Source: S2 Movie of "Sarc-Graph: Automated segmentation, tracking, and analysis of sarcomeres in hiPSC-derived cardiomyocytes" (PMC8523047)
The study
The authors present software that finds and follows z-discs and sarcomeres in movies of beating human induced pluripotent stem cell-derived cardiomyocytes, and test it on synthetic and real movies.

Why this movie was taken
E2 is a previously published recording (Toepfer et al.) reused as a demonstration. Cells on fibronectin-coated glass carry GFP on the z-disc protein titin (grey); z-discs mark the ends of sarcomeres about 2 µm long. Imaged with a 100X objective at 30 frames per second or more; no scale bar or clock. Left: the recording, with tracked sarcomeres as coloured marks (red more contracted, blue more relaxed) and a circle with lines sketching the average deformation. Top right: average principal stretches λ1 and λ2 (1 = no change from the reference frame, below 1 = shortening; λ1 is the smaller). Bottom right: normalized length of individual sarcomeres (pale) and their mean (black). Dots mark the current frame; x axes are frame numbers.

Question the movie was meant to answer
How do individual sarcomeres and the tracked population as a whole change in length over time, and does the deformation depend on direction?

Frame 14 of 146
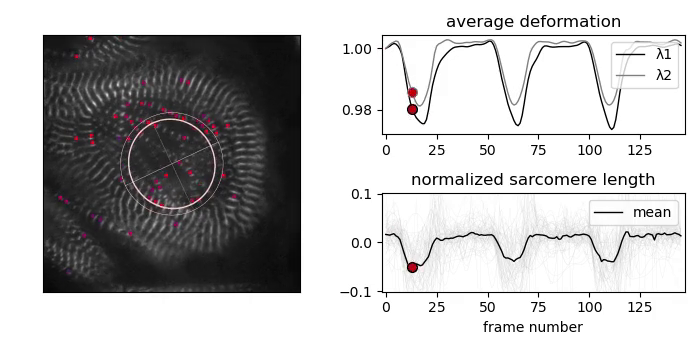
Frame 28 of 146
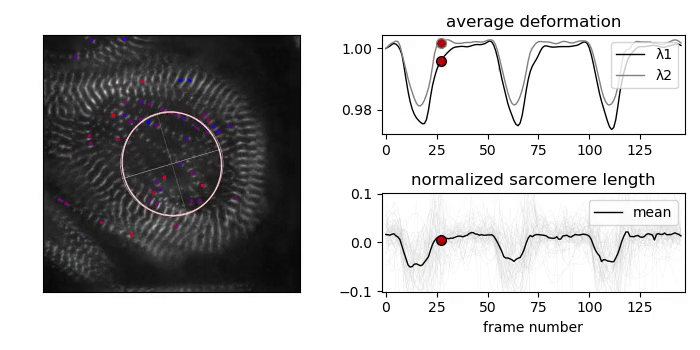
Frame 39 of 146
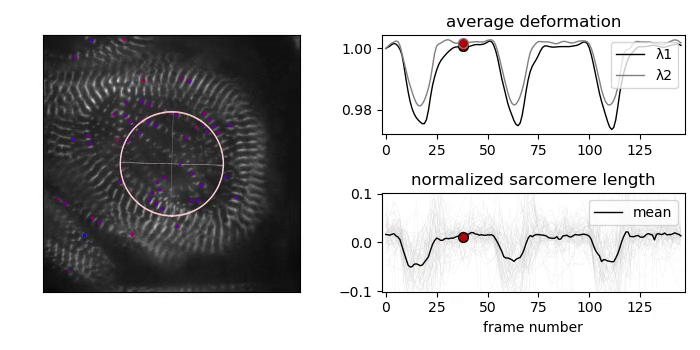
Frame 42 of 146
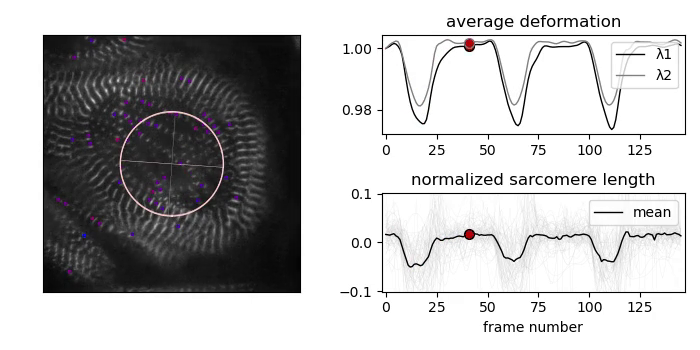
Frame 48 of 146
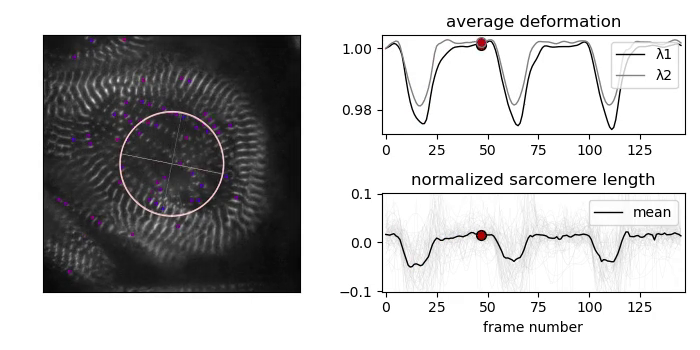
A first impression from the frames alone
The strain axis repeats a similar rocking path in each beat, with an abrupt reversal during relaxation. Seen: near peak and early relaxation the roughly left-right axis turns one way. In beat one it goes from tilted up to the right (13-14), to level (17), to tilted down to the right (21). In beat two it makes the same turn across 59, 63 and 67. In beat three it goes from nearly level (108) to down-right (112), after a slightly down-right onset (104). Then within about 4-5 frames of fast relaxation it swings back to up-right (25, 71, 117-119) and drifts to down-right at rest (46, 79, 125). The notes treat this as rocking, but the sign and phase look similar in all three beats, which noise would not readily give. Inference: relaxation is not the reverse of contraction. The ring of myofibrils may shorten and release region by region, so strain direction follows a repeatable loop. The axis is weakly defined when the λ1-λ2 gap is small, but the reversal starts when the gap is near its largest (about 0.008).

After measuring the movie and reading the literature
Heart cell's parts shorten in a repeating order
In one beating heart cell filmed for three beats, the software's drawn contraction axis swings back in relaxation each time, but its direction depends on which marks are sampled; re-registering the image suggests that regions of the rim shorten and release at different times in nearly the same order each beat.

What is missing comes first: one cell, three beats, no sector-level positive control, and no test of regional timing in another movie. Cause was not tested.

A beating heart cell need not relax by running its contraction backwards. The first reader inferred this from the software's sketched strain axis, which turned near peak and swung back in relaxation. The swing is there in 3 of 3 beats: +26, -10, +31 degrees, then +19, -13, +20, then +1, -18, +31. The opening up-right stage is clear in 2 of 3, and the tilt at rest is not consistent.

As a whole-cell axis it does not stand. It is a least-squares average over tracked sarcomeres. Nine peripheral marks of the 52 recovered carry 45% of the leverage, at least four of them on other cells by eye. Bootstrap ranges include zero for 6 of 6 swings, which meets one of the first reader's refuting tests. Registering the image gives other axes, and two patch sets even turn in opposite directions. A synthetic warp with the drawn path was recovered, so this method could have seen it.

The evidence is not one-sided. The other two refuting tests were not met: with a fixed set of marks a damped path persists, and it is broadly common to the beats. Without the nine, beat one is kept and relaxation is up-right in all three beats; only the peak of beats two and three is unstable. Patches nearest the marks also agree with the drawn axis late in relaxation. The reversal may therefore be real for the sampled sites.

The idea of region-by-region release is supported more directly. In 8 of 8 rim sectors, shortening along the rim repeats over three beats (r 0.943 to 0.997). The lower rim peaks 5 frames after onset, upper 10, lower-right 12, lower-left 15. The upper-left shortens twice, the second time at frame 18, as 3 of 8 sectors lengthen 1-3% past rest. Two sectors were barely measurable in the first fit, stated errors are too small because patches overlap, and moving overlays or focus could contribute. A late region pulling on released ones is inference, and neighbouring cells, with later timing, may take part.

The paper's E2 figure plots no angle and its text calls the cell nearly isotropic. The reversal is absent in 3 of 3 readable other movies. Sector-wise uneven beating is known in such cells, so this is a modest new case. Raw movies of isolated cells over many beats would decide it.

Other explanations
1. Angle noise alone (10%): the fixed set of marks keeps a similar path and patches near the marks agree in late relaxation. Against it only in part, as bootstrap over marks is wide. It fits rest and near-isotropic peaks.
2. Gaussian process smoothing ripple (20% as a contributor): the angle is smooth and swings at rest; unsmoothed positions not available, so untested. Registration was not smoothed in time.
3. Pull from neighbouring cells (30% as a contributor): lower-left cell half-rise 13.3 and half-fall 27.2 in beat 1, later than the main cell's 10-11.5 and 24-26. Not excluded.
4. One fixed delay between vertical and horizontal shortening: 1.4-2.0 frames on rise, 1.8-2.6 on fall; bootstrap excludes zero only in beat 3. Cannot tell.
5. Tracking alias, moving overlays or out-of-plane motion making the sector curves (20%): 320 of 372 patches agree forward and backward, but there is no sector-level control and focus was not separately tested.

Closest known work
Nearest: PMC3984432 (opened, passages): image correlation in eight 45-degree sectors of single hiPSC cardiomyocytes with no clear axis; sectors differ, and some areas are pushed away from the beating focus. Left as new: labelled z-discs, rim strain rather than motion, and the repeat of each sector's curve over 3 beats in this one cell.
PMC13574337 (opened, passages): sarcomere tug-of-war and over-extension, largely stochastic between beats on stiff substrates, with some fixed heterogeneity. Differs: single sarcomeres in lines, not sector averages; averages may repeat even when sarcomeres do not, so no contradiction.
PMC6485312 (opened, passages): SarcTrack, source of the recording; per-sarcomere contraction and relaxation times. No regional order found in passages read.
PMC7511828 (opened, passages): cell sheets, contraction from many sites, relaxation from the centre. Differs in scale.
PMC12784218 (opened, keyword search): aligned bundles; no strain-axis result found.

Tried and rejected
Axis extraction with a wrong circle centre. Mark tracking that kept only 25 marks; replaced by 52. In a check dropping five outer marks moved the axis to about -70 at peak in beat 1; with 52 marks this did not hold, so it is not used. First registration gave a clockwise turn with block-bootstrap SE 4-15 deg in the beats, most contraction-against-relaxation differences just including zero; the stricter set turned the other way, so no whole-cell loop is claimed. Radial sector timing was incomplete. First sector strains lacked 2 of 8 sectors, and under half of main-cell patches passed (0.48).

